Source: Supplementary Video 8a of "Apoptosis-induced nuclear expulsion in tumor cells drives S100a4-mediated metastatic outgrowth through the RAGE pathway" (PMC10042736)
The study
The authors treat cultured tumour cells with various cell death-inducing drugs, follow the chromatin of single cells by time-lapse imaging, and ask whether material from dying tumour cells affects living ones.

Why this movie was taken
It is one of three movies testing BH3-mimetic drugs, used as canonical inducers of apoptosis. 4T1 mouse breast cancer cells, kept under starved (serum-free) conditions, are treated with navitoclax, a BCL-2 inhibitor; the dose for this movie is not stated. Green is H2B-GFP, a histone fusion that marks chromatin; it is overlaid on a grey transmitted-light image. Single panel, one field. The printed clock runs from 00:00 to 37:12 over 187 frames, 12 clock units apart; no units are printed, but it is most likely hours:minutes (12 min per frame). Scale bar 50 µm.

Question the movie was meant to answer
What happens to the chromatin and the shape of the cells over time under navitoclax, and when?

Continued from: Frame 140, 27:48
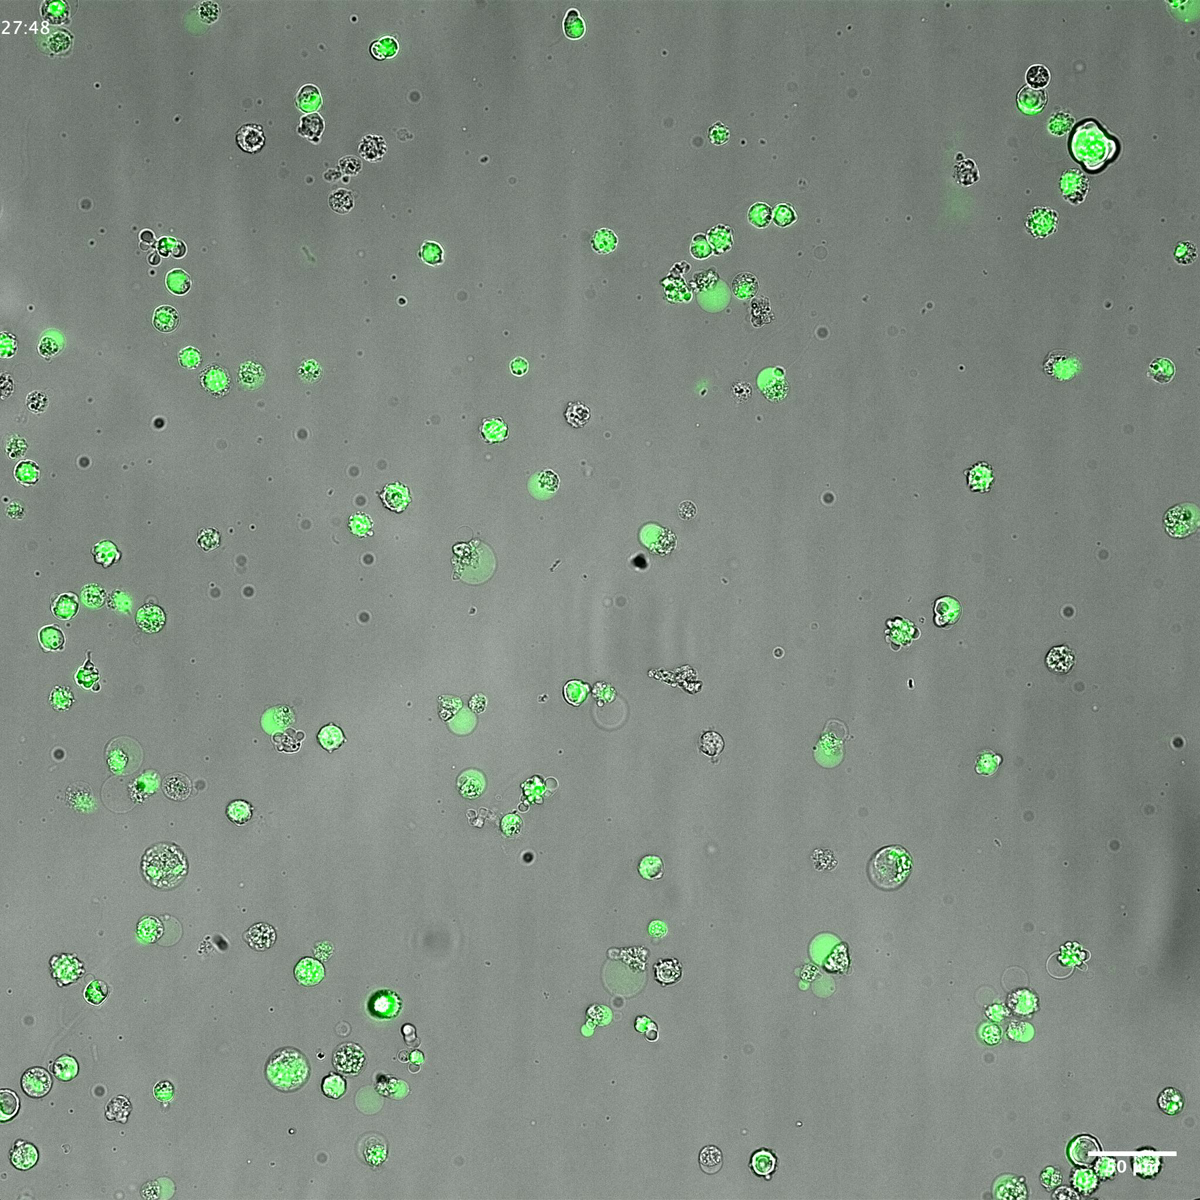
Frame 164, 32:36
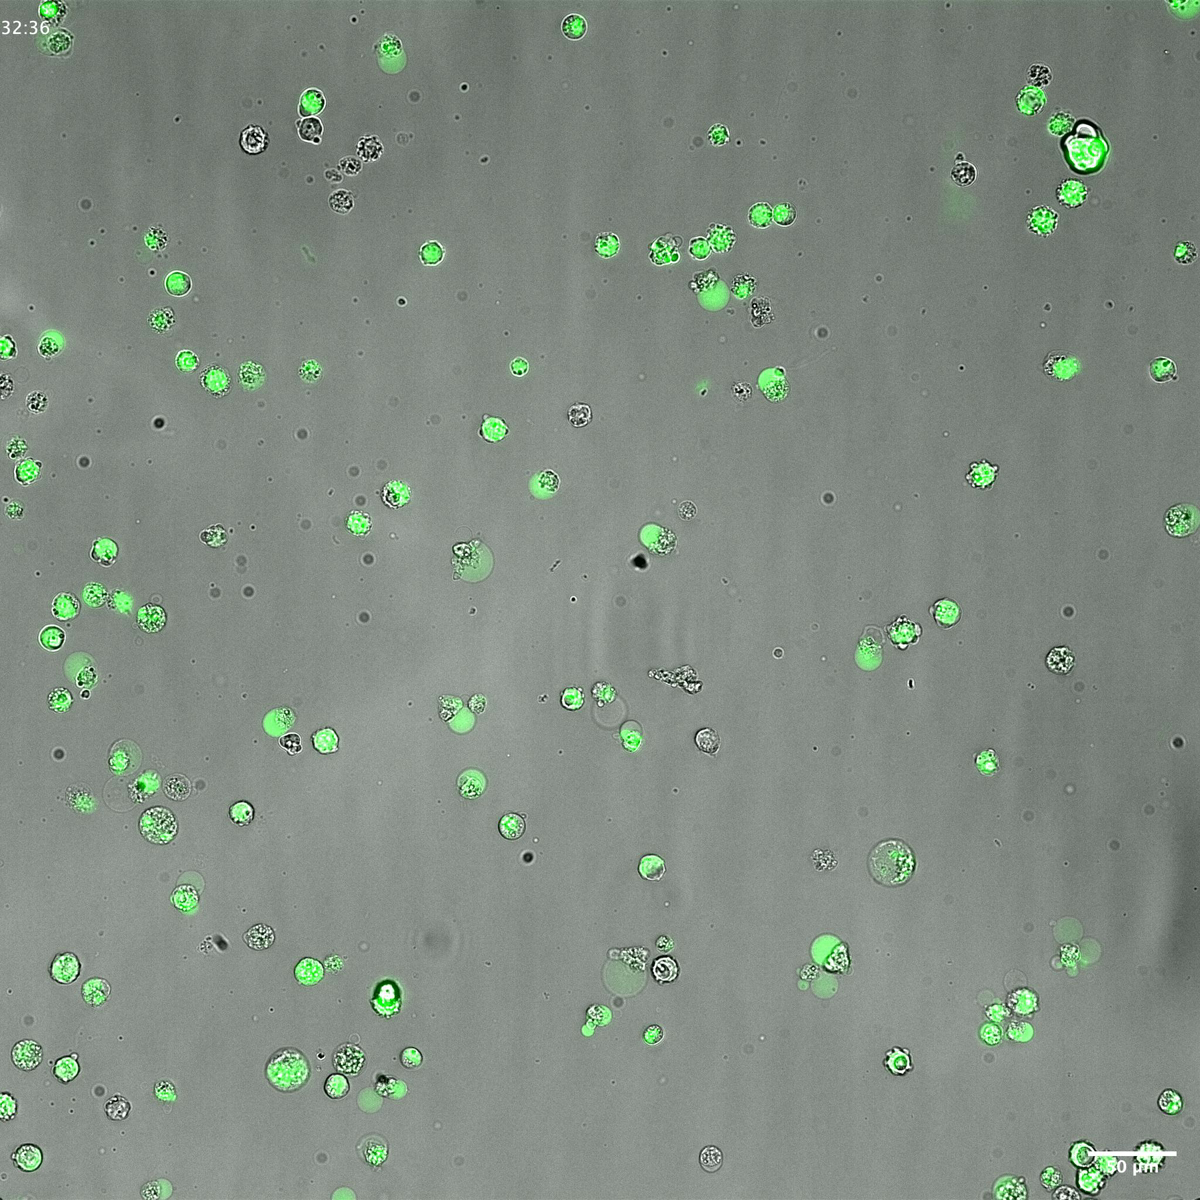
Fragmented cells are expelling chromatin hours after break-up, while others draw their lobes in. Near the top edge, a cell beaded at 25:00 is smooth by 28:36 and has an H2B-GFP-filled balloon by 29:00. At left, the ragged cell, beaded since about 25:00, keeps bright chromatin until 31:48 and bears a filled balloon at 32:00. Beside the lower-right cluster, the cell that had lobed next to an empty balloon loses that balloon by 29:48 and contracts into a compact bright body; at 31:00 several new, filled balloons burst from it at once and the body dims. The label did not enter the old bleb, which favours chromatin bursting out over slow seepage.

Retraction continues too. In the upper right-of-centre pair, one cell has an empty bleb at 30:12, carries one in a different place at 31:00 and has none by 31:48. Several lobed cells are rounder by 32:36, including the bottom cell that had split into beads, so its pieces were connected. The outsized cell stretches around 31:24 with an H2B-GFP-bearing bulge, then draws back by 32:12.

The large right-side vacuolated cell has swollen further and turned pale with faint specks, though bright chromatin still lines one side; it has probably lysed without releasing most of it. A smaller one has lost its vacuole and regained broad H2B-GFP.

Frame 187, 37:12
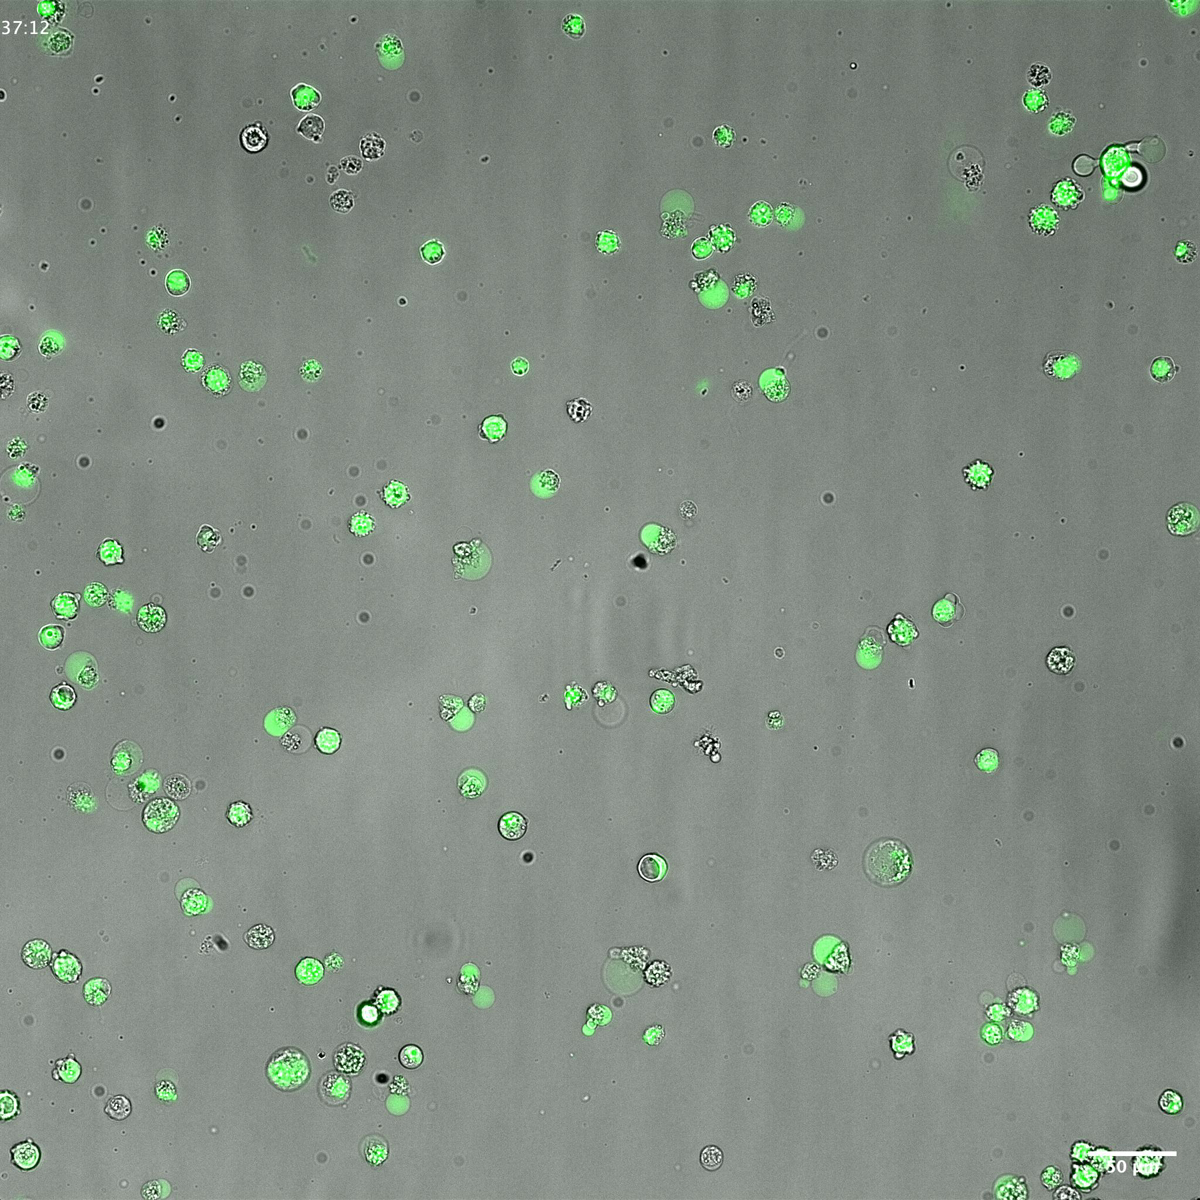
The outsized, probably polyploid cell finally goes into violent break-up after more than 30 hours of bulging around broad chromatin. It tears into uneven lobes at 32:48, by 33:00 throws out clear protrusions around clumped H2B-GFP, is a cluster of bright lobes by 34:12, and by 37:12 has a compact bright body with nearly empty balloons on stalks. Chromatin breaking up as the cortex contracts fits late caspase execution, although lobes here can retract, and no large chromatin release is seen from it before the movie ends.

Release continues in cells that were further along. In the upper-centre cluster, a cell grape-like since about 25:24 bears a faintly filled balloon by 33:24 and its remnant then dims. In the nearby pair, the cell whose blebs had gone by 31:48 stays smooth, has an empty balloon at 36:24 and a filled one at 37:12. Unlabelled cells swell or fragment too.

A few cells still interconvert: one near the lower centre now has a vacuole and a chromatin crescent. Over 37 hours, navitoclax-treated cells thus die asynchronously, often breaking into lobes, sometimes rounding, then expelling H2B-GFP into balloons, most of which persist and some of which empty. Without a control, starvation's share is unknown.

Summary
Navitoclax blocks BCL-2, BCL-XL and BCL-w, which in other cells lets BAX and BAK permeabilise mitochondria and trigger caspases. Here the round, weakly attached, starved 4T1 cells die one at a time, probably because each reaches its own threshold. From 00:24 blebbing spreads through part of the population, and by 00:48 one cell breaks into H2B-GFP-bright lobes within 24 minutes; others follow throughout. From about 05:12 many unfragmented cells hold large vacuoles that press the nucleus into a crescent, then lose them, turn knobbly, buckle or lyse.

Many broken-up cells then expel their chromatin label. At 03:24 a fragmented cell empties into a smooth H2B-GFP-filled balloon; a second does so at 07:00, others from 08:36, and more to the end. In nine cells followed, release came roughly 1.5 to 10 hours after break-up. Several first drew their lobes in and became smooth spheres, so rounding was a stage of dying, not rescue. Apoptosis of other tumour cells causes such nuclear expulsion through Padi4 (PMC12317086). Other cells turn pale and speckled, probably after rupture. The outsized cell breaks up only from 32:48. Some cells are still compact and H2B-GFP-bright at 37:12, though that does not prove they live.

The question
The movie answers it largely. Cells bleb first; a few fragment from about 00:48, the first H2B-GFP-filled balloon appears at 03:24, vacuolation is common from about 05:12, and balloons multiply from about 09:36. Chromatin goes from a broad nucleus to clumps or bright pieces, sometimes to a rounded mottled sphere, and then in many cells into a smooth balloon beside a dim, grainy remnant.

Timing is clear for single cells but not for the population, which never synchronises. The movie has no caspase, DNA or viability marker and no untreated starved control, so alone it cannot prove apoptosis, DNA release or dependence on navitoclax. Companion navitoclax movies of 4T1 help: by 24 h about 45% of H2B-GFP objects are enlarged (over roughly 230 µm²) with Padi4 and caspase-3 intact, against 25% in Padi4 knockouts, 12% after caspase-3 knockdown and 11% with both. Padi4-knockout chromatin still fragments but mostly stays in bright pieces. That is one field each, but it argues against purely passive swelling.

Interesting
1. H2B-GFP leaves the body for a balloon within one or a few frames. The large lower centre-right balloon then lasts from 07:00 to 37:12 while slowly shrinking, whereas two small ones beside it vanish by 07:24 and a lower-left one fades between 18:48 and 20:36. Old clear blebs are often not what fills: new balloons swell beside or around them, and the central pair's clear balloon is still nearly empty at 37:12. I am confident of the pattern; decondensation bursting the nuclear envelope is the likely mechanism. A DNA dye, a lamin reporter, a citrullinated-histone stain and DNase would test it.

2. Vacuoles form, apparently fuse and disappear, sometimes just as blebbing begins. They could be macropinosomes or swollen endosomes or ER, and a response to the drug or to starvation. I am sure of the vacuoles, unsure of their source. Fluid dextran, organelle markers and a vehicle control would test this.

3. Dramatically lobed cells can round again and still be doomed. The lower-left cluster of 14:12 is smooth by 17:24 and expels its chromatin at 18:48; the right-side multilobed cell is smooth from about 10:48 and empties at 17:00. Perhaps contraction stops as energy fails, then calcium entry activates Padi4. Not every rounded cell releases within the movie. A caspase reporter, a calcium sensor, an annexin V probe and ROCK inhibition would help.

